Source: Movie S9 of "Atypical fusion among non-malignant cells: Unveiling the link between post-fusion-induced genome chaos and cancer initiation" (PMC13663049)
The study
The authors coculture two populations of non-transformed human M13SV1 breast epithelial cells, one expressing H2B-GFP and one H2B-mCherry, select clones from spontaneous cell fusion that carry both labels ("hybrids"), and follow these clones from early (4-6) to late (20-22) passages.

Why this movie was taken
It belongs to the live-imaging set used to follow the fates of single hybrid cells and their progeny. H2B labels chromatin: green is H2B-GFP, red/orange is H2B-mCherry, and overlap looks yellow; grey is phase contrast. Single panel. Two arrows in the first frame presumably mark the two hybrid cells to follow. For this assay cells were synchronised by double thymidine block, reseeded, and imaged from about 6-8 h after release on an Incucyte SX5 (20x objective), one image every 15 min for up to 72 h. The format suggests this system, but the caption does not confirm it. No clock or scale bar is visible in the supplied frames; clone and passage are not given.

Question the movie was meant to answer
What do the two marked cells and their nuclei do over the recording?

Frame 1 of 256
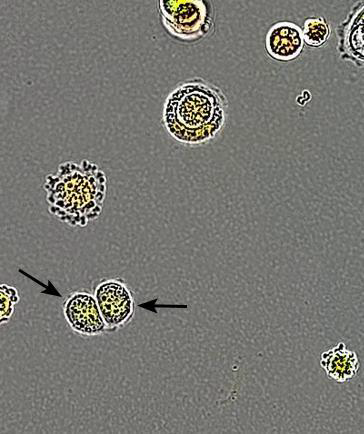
These are hybrid breast epithelial cells, each descended from a fusion between an H2B-GFP and an H2B-mCherry parent. Because H2B is built into nucleosomes, both labels follow the chromatin: when they coincide, a nucleus carries histones from both parental reporters, though this cannot say how many chromosomes of each parent remain. A fused cell starts with extra genomes and extra centrosomes, so its mitoses may be bipolar, multipolar or fail at cytokinesis. The recording asks which of these fates the marked pair takes, and whether they stay separate.

At the start the cells are rounded and sparse, with no spread lamellae, as expected if they were recently reseeded and are still building integrin adhesions. Several neighbours are covered in blebs, where cortical contractility pushes membrane outward; this can accompany attachment, but also early death. One large neighbour encloses a round, labelled body, either its nucleus or possibly an engulfed cell.

The two marked cells are smooth and pressed together along a flattened, distinct boundary, so they are probably still two cells. Both carry overlapping H2B signals, but no condensed chromosomes or clear nuclear outlines are resolved. They could be recent sisters, an undissociated doublet or neighbours that adhered after seeding; one frame cannot decide.

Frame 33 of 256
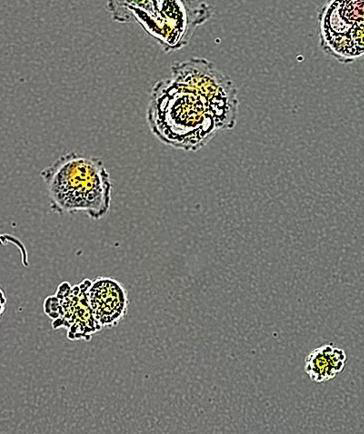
Both marked cells begin blebbing, and one of them recovers twice, so this looks like cortical remodelling in living cells more than a march into apoptosis. The left cell blebs first and keeps large blebs. The right stays smooth until about 3.5 h, blebs for roughly 2 h, smooths, then blebs and smooths again in the last hour (at one image per 15 min). Blebs form where myosin-driven pressure detaches membrane from cortex, and they retract once actin and ERM linkers are rebuilt; the left cell's outcome remains open. Their boundary persists and the H2B signal stays diffuse, so neither division nor renewed fusion is visible over about 8 h.

The blebbed neighbour above them has replaced its blebs with a thin, spreading margin around a compact H2B-labelled nucleus, which favours attachment over death as the cause of its blebbing.

The large neighbour briefly resolves into several rounded bodies, then spreads around a labelled sphere in a phase-bright space, with more labelled chromatin to one side. This favours a cell-in-cell structure over a simple nucleus, though overlapping cells remain possible.

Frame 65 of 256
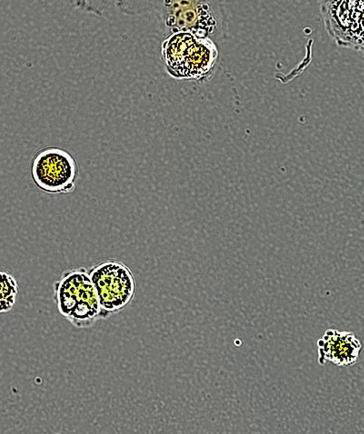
The left marked cell regains control of its cortex: its large blebs shrink over the second half of this interval (again about 8 h at 15 min per frame), leaving a mostly smooth outline with a faint thin fringe. This supports reversible blebbing over apoptosis. Phase-bright vacuoles appear inside it as the blebs retract, possibly from membrane retrieval or fluid uptake, or from stress. The right cell stays smooth, the boundary persists, and neither cell shows condensed chromosomes, division or fusion.

The spread neighbour above withdraws its lamella and becomes a phase-bright sphere. Its nucleus, earlier mottled with dark, probably nucleolar, gaps, is no longer distinct. This could be mitotic entry, but without a resolved chromosome plate, detachment is also possible.

The large cell-in-cell candidate elongates, and a flattened, labelled nucleus shifts away from the enclosed sphere. It ends beside a compact, two-lobed body with label in both lobes. Release of an inner cell or separation of overlapping cells could explain this; at least three labelled bodies now suggest more than one host and guest.

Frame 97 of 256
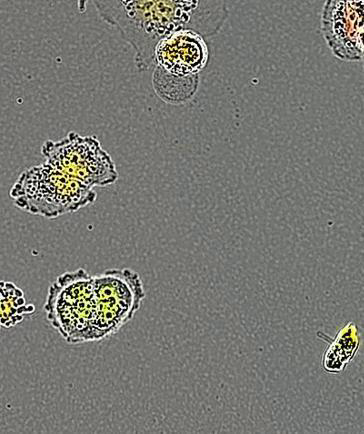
Mitosis is now under way in this group, about 8 h on at 15 min per frame. The rounded neighbour above the pair divides: its H2B gathers into a dense crescent, then two labelled cells appear, one flattening before the other. This confirms mitotic entry over detachment. The daughters spread with their nuclei close together; their boundary becomes hard to see, so close adhesion or incomplete separation are both possible.

The left marked cell enters mitosis and fails to divide. It gathers its H2B into coarse bright clumps, becomes a phase-bright sphere for about 1.75 h, then within one 15-min step is cleaved into a small and a larger body, both labelled. The furrow regresses, and about 45 min later one blebbing left-hand cell remains. A labelled bleb could look similar, but preceding rounding and chromatin change favour failed cytokinesis. The cell had hardly spread, and abscission normally needs integrin adhesion (PMC6702736), so weak attachment may have contributed; extra centrosomes are equally possible.

The right cell keeps an interphase nucleus with dark, probably nucleolar, gaps throughout. A ruffled lamella then surrounds the pair and their boundary fades, which fits tight adhesion or fusion without proving either.

The upper cell cluster inflates an unlabelled balloon that persists, suggesting lasting cortical or membrane failure in one cell.

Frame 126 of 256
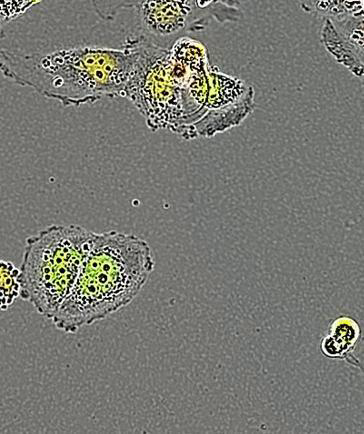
Both marked cells are now settled in interphase and spread widely over about 7 h, forming broad lamellae around flat nuclei. A line between them becomes clear again across the joined cell body, which favours two adhering cells over fusion. Their nuclei differ: the right is one smooth oval with a few large probable nucleoli, while the left is irregular, patchily labelled and full of many small ones. An uneven nucleus is what a mitosis without cytokinesis would leave, since chromosomes re-enclosed in several groups make several nuclei or lobes; the number cannot be counted here. Their H2B label is weighted toward GFP compared with the divided neighbour, suggesting unequal reporter expression.

That neighbour completed cytokinesis: its daughters separate into two mononucleate cells, with similar overlapping label, and then migrate apart.

The balloon enlarges until it fills most of its rounded cell, pressing labelled chromatin into a rim crescent beside a compact, mCherry-dominated body. This resembles a host with a dying inner cell; acid quenches GFP more than mCherry, so lysosomal acidification is possible but untested. Motile neighbours then crowd against or over the sphere; engulfment is unproven.

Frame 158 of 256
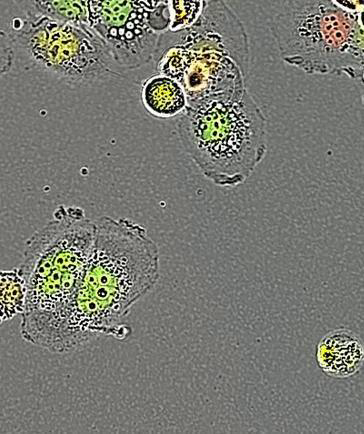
The marked pair stays in interphase as two adhering cells for another 8 h or so (at 15 min per frame). Their boundary persists while their ruffling edges remodel. The right nucleus enlarges but keeps a smooth oval outline with a few prominent, probable nucleoli. The left nucleus has an indented outline and many smaller ones, suggesting lobes or several nuclei packed together, as expected after a failed cytokinesis. Interphase growth without division would fit DNA replication or slow re-spreading; label area cannot separate these. A dark strand that appears at the left cell's margin within one step resembles the loose filaments drifting through the dish, so it is probably stuck debris and not a cell process.

Among the neighbours, a cell carrying both reporters, probably one of the recent daughters, pulls in its lamella, trails a thin tail, then quickly rounds into a phase-bright sphere. This fits mitotic entry, though no chromosome plate is resolved. The GFP-weighted cell beside it moves off the balloon and spreads.

The balloon loses its sharp rim, probably by deflating or being covered, while its mCherry-dominated body persists, consistent with slow degradation of an inner cell.

An isolated two-lobed, phase-bright cell swells into a dull, granular sphere with off-centre label, then stays inert, suggesting lytic death.

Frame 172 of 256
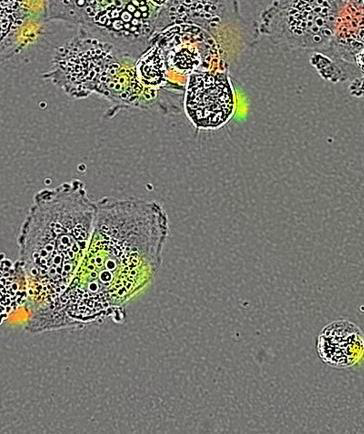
The neighbour that had rounded up completes a bipolar division, confirming the earlier suggestion of mitotic entry. Its H2B gathers into a rough band, probably a metaphase plate, and within about 45 min (at 15 min per frame) two rounded daughters each carry both reporters. They spread within another half hour, stay linked by a narrow neck, then draw together again with probable nucleoli re-formed; abscission is not resolved.

The GFP-weighted cell beside them accumulates phase-bright vacuoles around its nucleus, then abruptly rounds in about 30 min, leaving retraction fibres still anchored to the substrate. This could be mitotic entry or stress-induced contraction. The label now lies outside several cells because the channels are misregistered, so it is not chromatin expulsion.

The marked pair stays in interphase, with a sharp boundary and prominent nucleoli. Before the misregistration, the left nuclear cluster is compact and can pass for a single oval, but its outline stays more indented than the right nucleus, so lobes or closely packed nuclei remain likely.

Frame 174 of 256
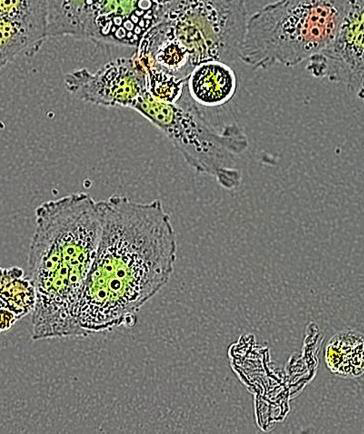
The GFP-weighted neighbour is in mitosis, so its sudden rounding was mitotic entry and not simply stress contraction. With the channels realigned, its H2B lies inside the sphere as a condensed, band-like mass, then looks more ragged 15 min later. That fits chromosomes still aligning, or a plate tilting; no anaphase is visible, and spindle polarity is unresolved. Fine retraction fibres remain, probably holding the rounded cell to its former adhesion sites.

The recent daughters keep one nucleus each, with clear nucleoli. One daughter elongates and pushes a long lamella with ruffled tips past the rounded cell, into newly open space, as expected when Rac-driven protrusion resumes after mitosis.

The marked pair remains in interphase and the boundary persists. The right cell shows one large oval nucleus; the left cell's label fills a similar area but is notched and crowded with small nucleoli, so one lobed nucleus or several packed nuclei cannot be told apart here. Compact, mCherry-weighted bodies persist in the upper cluster, compatible with degrading cell remains.

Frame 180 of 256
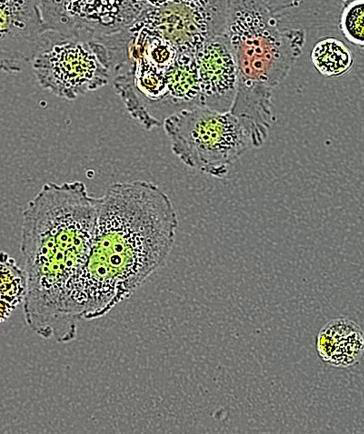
The GFP-weighted neighbour completes a bipolar division, settling the spindle polarity I left open. Its chromatin is still one condensed, elongated mass 15 min into this interval. By the next frame, another 15 min later (at one image per 15 min), two rounded daughters of similar size each hold labelled chromatin, so anaphase and furrowing fell within that gap. Within about 30 min more the daughters flatten and each shows one decondensed nucleus with probable nucleoli. Both keep GFP-weighted label. Equal chromosome segregation cannot be judged at this resolution, and abscission is unresolved.

The earlier daughters finally part: as they migrate in opposite directions the neck between them stretches into a thin tether, then vanishes within 15 min. Either abscission or traction may have broken it. One daughter spreads; the mCherry-weighted cell moves toward the cluster and extends a lamella to meet it.

The marked pair remains in interphase, with separate nuclei and a persistent boundary; only its lamellar edges remodel.

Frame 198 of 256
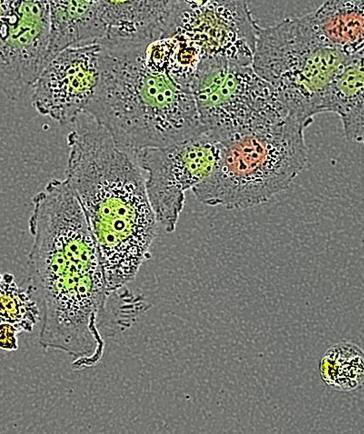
The marked pair turns from isolated spreading to directed migration and joins the neighbouring cluster, over about 4.5 h at 15 min per frame. The right cell pushes a broad lamella toward the cluster, and its nucleus moves ahead of its partner's as the two slide along their sharp boundary, further evidence against fusion. By the end its front meets neighbours that were also advancing; cadherin adhesion probably follows, but this is not shown. The dark strand at the pair's rear keeps its shape as it is towed, as an adherent filament would, so it says little about retraction. Neither cell enters mitosis. The right keeps one nucleus; the left now looks clearly two-lobed, so one lobed nucleus or two or more packed ones remain possible.

The recent GFP-weighted daughters spread widely while their many small nucleoli give way to fewer, larger ones, consistent with post-mitotic nucleolar coalescence. The mCherry-weighted cell settles against a cell carrying both labels, and the group becomes a more continuous epithelial sheet. The compact remains persist.

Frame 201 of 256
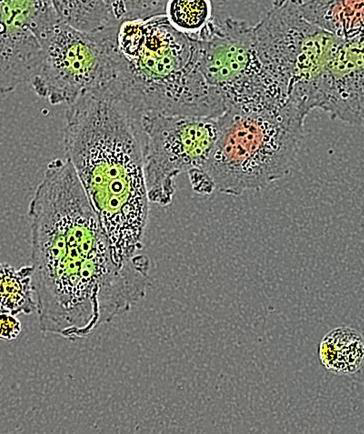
A cell of the upper cluster carrying both reporters is probably entering mitosis. Its dim nucleus is already mottled, without distinct nucleoli, while the cell is still flat. Within about 30 min (at 15 min per frame) the cell then pulls in and becomes a phase-bright sphere with speckled H2B. Loss of adhesion, a stiffening cortex and osmotic swelling usually drive mitotic rounding. No chromosome plate is resolved, so stress or detachment remains possible. As it rounds, the compact remains come to overlie the nucleus of a GFP-weighted neighbour, which could mean dragging or overlap and does not establish engulfment.

The marked pair stays in interphase. Allowing for field drift, the right nucleus keeps advancing toward the cluster while the left barely moves, so the right cell stretches and its organelle-rich rear narrows along the sharp boundary. That independent movement again argues against fusion. The left nucleus remains lobed and unresolved as one nucleus or several.

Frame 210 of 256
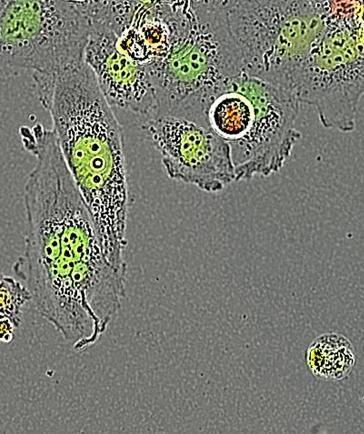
The upper-cluster cell completes a bipolar division, confirming that its rounding was mitotic entry. It is one sphere until two smaller rounded bodies replace it within a single 15-min step; one frame later they are flattening.

The mCherry-weighted neighbour then probably enters mitosis. It draws in its margin, leaving a fringe of fine retraction fibres, and within about 30 min becomes a phase-bright sphere. Its H2B turns coarse and clumped as the dark nucleolar gaps disappear, but no plate or anaphase is resolved. Adjacent cells push ruffled lamellae around and probably beneath it until their fronts meet, so the sheet closes the vacated space.

The compact remains no longer overlie the GFP-weighted nucleus, favouring transient overlap over engulfment.

The marked pair stays in interphase, separated by a sharp boundary. The right cell becomes slimmer and more elongated around one oval nucleus. The left nucleus now suggests several lobes, compatible with a multilobed nucleus or multiple nuclei, including after failed division.

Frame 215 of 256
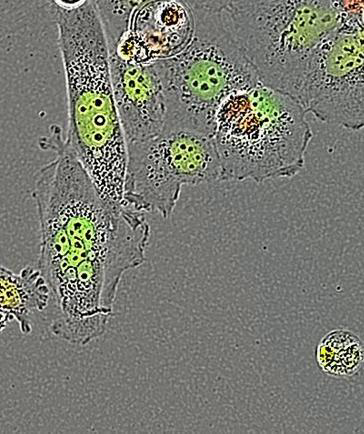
The mCherry-weighted cell completes a bipolar division, confirming mitotic entry. It is one sphere until two similar rounded bodies, each with label, replace it within a single 15-min step. About 30 min later the daughters are flattening against a GFP-weighted neighbour, which keeps its lamella spread; abscission is unresolved.

The right marked cell pulls in its organelle-rich rear as its nucleus moves farther from its partner's, consistent with actomyosin contraction and adhesion release in migration. A neighbour's lamella closes the gap along its flank. The left cell pushes a ruffled lamella into the vacated space, while the filament stuck at its rear is merely swung aside. The left nucleus keeps several closely packed lobes or compartments, as expected if segregation or nuclear re-formation went wrong in its failed division; both cells stay in interphase.

Around the compact remains, a clear balloon inflates again, suggesting renewed vacuole or membrane swelling. Another GFP-weighted cell above the pair rounds up with speckled H2B, probably entering mitosis.

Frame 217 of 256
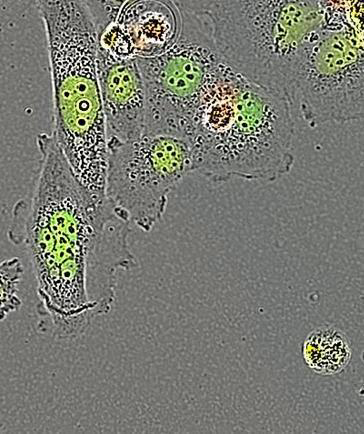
The daughters of the mCherry-weighted cell leave mitosis at different speeds, over about 30 min at 15 min per frame. The upper one flattens first, its label becoming dim and diffuse among cytoplasmic granules as its chromatin probably decondenses. Its sister stays compact and phase-bright against the GFP-weighted nucleus. Re-adhesion probably depends on how much free substrate each daughter can reach, and this space is crowded; abscission remains unresolved.

The marked pair stays in interphase with its sharp boundary. The right cell keeps one oval nucleus, whose largest nucleolus has a phase-bright centre, perhaps a nucleolar cavity. The left cell's lobed compartments hold their arrangement. Its side lamella becomes thinner and less ruffled; the filament caught at its rear only changes its bend.

The balloon stops enlarging, though its mCherry-dominated body shifts inside it. The cell that rounded above the pair drifts out of view, leaving its mitotic entry unconfirmed.

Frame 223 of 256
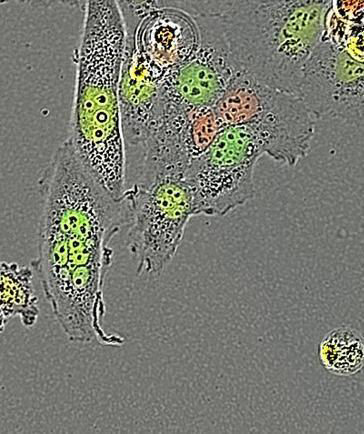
The slower mCherry-weighted daughter completes mitotic exit, so both sisters are now flat, each with one nucleus. It stays a phase-bright sphere for another 30 min (at 15 min per frame), then flattens over about 45 min as its H2B spreads out and many small, probable nucleoli appear. The delay was therefore slow re-adhesion, not arrest or death. As the sisters take up space, the adjacent GFP-weighted nucleus shifts away and the broad shared margin remodels into separate ruffled fronts.

The lower cell carrying both reporters elongates and migrates into open space, away from its upper neighbour.

The marked pair stays in interphase. The left cell withdraws its ruffled side lamella and extends its rear edge. The attached filament swings out freely beyond the cell, which shows that only part of it is held. The left cell's nuclear compartments are now more clearly outlined, each with probable nucleoli, which favours several nuclei or deep lobes over simple overlap and fits re-enclosure of its chromatin after the failed division.

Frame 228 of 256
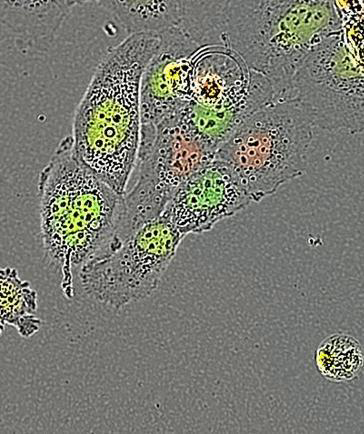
The marked pair now contracts and draws closer together over about 75 min (at 15 min per frame), still in interphase. The right cell withdraws its long upper extension, becoming shorter and broader around one oval nucleus. The left cell first narrows its rear, then pulls it in mostly during the last 30 min as its nuclei or lobes move toward its partner and pack into a rounder cluster. Actomyosin contraction with release of rear adhesions would explain this. The filament at its rear is dragged along and partly drawn onto the cell, which shows how firmly the retracting rear grips it. The boundary remains distinct, so the cells are drawing closer, not fusing.

The mCherry-weighted sisters part, their nuclei moving apart with a visible cell border between them. The lower cell carrying both reporters advances alongside the left cell and fans out a ruffled lamella near the area that cell vacates. The balloon travels with the shifting sheet, and its mCherry-dominated body again overlaps a GFP-weighted nucleus, without establishing engulfment.

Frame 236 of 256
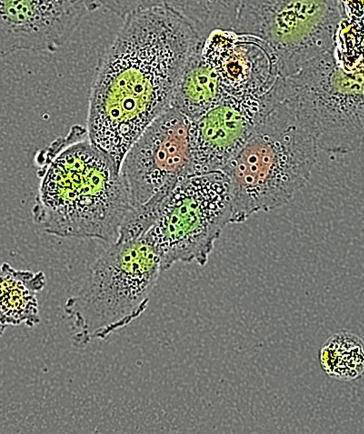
The marked pair moves further toward the cluster, still in interphase and separated by a sharp boundary, over about 2 h (at 15 min per frame). The right cell re-extends and broadens its upper end around one oval nucleus, so its earlier shortening was temporary. Along its flank, the bright border to the mCherry-weighted neighbour shrinks to the lower half, suggesting the upper contact has flattened or overlapped. The left cell follows, its multilobed nuclear compartments still packed together. It sweeps the attached filament from its rear to its outer side and onto itself, where a refractile knob still sits at the edge; cells carry particles bound to their surface this way, so the shortening is not reabsorption of a process. A smooth lamella forms at the former rear, while the outer edge contracts into a thick, bright rim with ruffles.

The mCherry-weighted sisters now show fewer, rounder probable nucleoli, consistent with post-mitotic coalescence. The GFP-weighted cell below them accumulates phase-bright vacuoles. Similar vacuoles preceded mitotic rounding in an earlier neighbour, but stress or fluid uptake is equally possible. The lower cell briefly collapses its lamella, then re-spreads within 30 min, indicating reversible contraction.

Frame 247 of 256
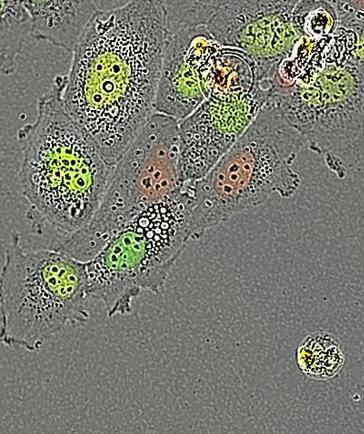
The GFP-weighted cell between the mCherry-weighted sisters is probably entering mitosis. Through most of this interval (about 2.75 h at 15 min per frame) its nucleus keeps large nucleolar gaps. In the last 30 min these give way to fine speckles, consistent with chromatin condensation and nucleolar disassembly, while its borders with both sisters brighten as it draws in. It is not yet a sphere, and no plate is resolved.

The lower GFP-weighted cell instead stays flat while its vacuoles enlarge and become fewer, suggesting fusion or swelling; its nucleus keeps clear nucleoli, so vacuoles do not reliably signal imminent division. This cell and the one below it migrate outward, and the upper mCherry-weighted sister extends behind them.

The marked pair stays in interphase. The left cell flattens its thick, ruffled edge into a broad lamella, and its multilobed compartments remain packed together. Their shared boundary loses its bright ridge, probably because the contact flattens; the nuclei remain well apart, so this does not show fusion.

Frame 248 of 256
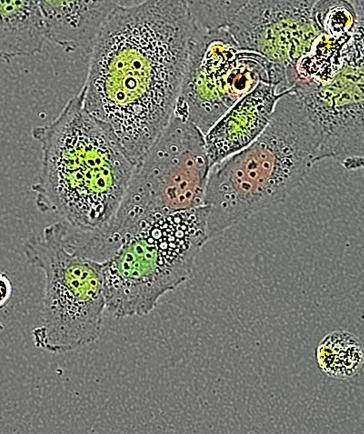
The GFP-weighted cell between the mCherry-weighted sisters is contracting quickly, which strengthens the case for mitotic entry. Within one step (15 min at the assumed rate) it changes from a flat cell into a narrow spindle with thick, phase-bright borders. Its lower end pulls up, and its H2B becomes smaller, brighter and coarsely speckled, as expected when chromatin condenses and the cortex stiffens. It is not yet a sphere and shows no plate, so compression or stress contraction remains possible. Beneath its retracting tip the sisters now meet along a shared border, and the left sister's nucleus shifts toward the vacated space.

The balloon shrinks to arcs beside its mCherry-dominated body, which becomes a compact, sharply rimmed ball. Fluid loss or a change in focus or position could explain this.

The marked pair stays in interphase: the right cell keeps one oval nucleus with its hollow-looking nucleolus, and the left keeps its clustered compartments. The lowest cell carrying both reporters withdraws its outer lamella, leaving a ruffled corner, while its GFP-weighted neighbour replaces a spiky edge with a smooth lamella.

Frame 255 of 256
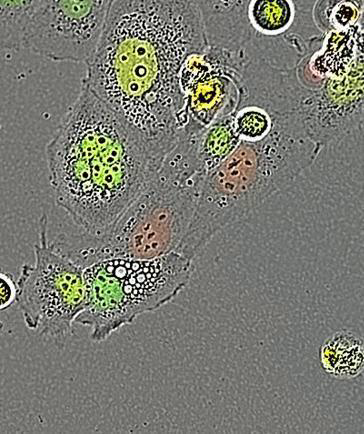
The GFP-weighted cell between the mCherry-weighted sisters completes a bipolar division, so its contraction was mitotic entry. It becomes a sphere within one step (15 min at the assumed rate), stays round with clumped H2B for about 45 min more, and is two similar, labelled bodies at the next step. One daughter then flattens within about 30 min around a nucleus with reappearing, probable nucleoli; its sister stays round, so re-adhesion is again asynchronous and abscission unresolved. The left mCherry-weighted sister moves away.

Near the upper remains, a GFP-weighted cell with a speckled nucleus pulls in and becomes a sphere, probably another mitotic entry. The balloon persists, while its mCherry-dominated body overlaps the GFP-weighted nucleus, which explains its mixed label.

The marked pair stays in interphase: one oval nucleus on the right, clustered compartments on the left. Over roughly 64 h the pair takes two fates without fusing. The left cell entered mitosis once, failed to divide, and has kept a multilobed or multinucleate state for about 44 h. The right cell never rounded for mitosis, yet its nucleus grew by about half in area after spreading, to roughly twice its neighbours'. That fits endoreplication or a prolonged, growing interphase; neither DNA content nor arrest is measured.

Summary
These hybrid cells attach, spread and migrate by remodelling actin and adhesions, and H2B reports what their chromatin does. Times assume 15 min per frame. The marked cells start as a rounded, adhering doublet. Both bleb reversibly during the first 16 h. From about 16.5 h the left cell gathers its H2B into clumps and becomes a mitotic-looking sphere; at 18.5 h it is cleaved into a small and a larger labelled body, and by about 19.25 h these have merged back into one cell. By 31 h both cells are spread in interphase with a boundary between them, the right with one smooth oval nucleus, the left with an irregular one. From about 45 h they migrate into the neighbouring cluster, sliding and contracting independently. The right cell never rounds for mitosis, but its nucleus grows by about half in area between about 35 and 60 h. The left cell's nuclear compartments are clearest from about 51 h. Both remain interphase cells at 63.5 h.

Neighbours meanwhile complete at least six bipolar divisions, rounding, dividing and re-spreading, often with one daughter flattening first. Conditions therefore permit proliferation, and the pair's failure to divide productively is specific to these cells rather than general to the culture.

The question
The marked cells take two different routes to a large nuclear mass without dividing or fusing. The left enters mitosis, fails cytokinesis (frames 67-78) and then carries lobed, clustered nuclear compartments (frames 204, 223, 255). This is endomitosis in its extended sense, mitosis without cytokinesis (PMC9957731). The right stays in interphase throughout while its single oval nucleus enlarges to about twice the area of its neighbours' (frames 126, 201, 255), which resembles an endocycle. Companion movies support both comparisons: a hybrid captioned as failed mitosis ends with a similar nuclear cluster, and one captioned as endocycle grows a similar large oval nucleus. The failed division is well supported, because rounding, chromatin change, a labelled furrowed pair and re-merging follow in order, although a labelled bleb is not strictly excluded. The endocycle is inferred: nuclear area is not DNA content, and flattening can enlarge a nucleus. The movie cannot decide between several nuclei and one multilobed nucleus, nor establish ploidy, arrest or senescence.

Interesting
1. The left cell entered mitosis while still rounded and barely attached. Abscission normally needs integrin adhesion, and in non-transformed fibroblasts furrow regression leaves binucleate cells that stop in G1 with p21 (PMC6702736). Weak adhesion may therefore have caused the failure, and the following 44 h in interphase would fit such an arrest. Extra centrosomes are an equal candidate, and a neighbour divided from a similarly rounded state. Centrin and tubulin imaging, fibronectin coating, and p21 and EdU staining would test this.

2. Reporter balance differs between cells: the marked pair is moderately GFP-weighted, some neighbours more so, while another cell and both its daughters are mCherry-weighted. Unequal expression, silencing or chromosome loss could explain this. The difference is clear, but the cause is unknown. Reporter copy number by FISH, single-cell sequencing and per-channel lineage tracking would test it.

3. A balloon beside a compact, mCherry-dominated body recurs from about 25 h to the end (frames 223 and 255). It may be a cell-in-cell structure whose guest is being slowly degraded, since acid quenches GFP more than mCherry. I have low to moderate confidence; swollen debris is possible. Confocal membrane imaging, LAMP1 staining and a pH reporter would help.

4. The right cell's largest nucleolus keeps a phase-bright centre (frames 178-255). The large nucleus in the companion endocycle movie has a similar one. This could be a nucleolar cavity linked to altered ribosome production in a large nucleus, but phase optics may exaggerate it. Fibrillarin and NPM1 staining with EU labelling would test it, alongside DNA content and EdU to ask whether the cell is polyploid or cycling.

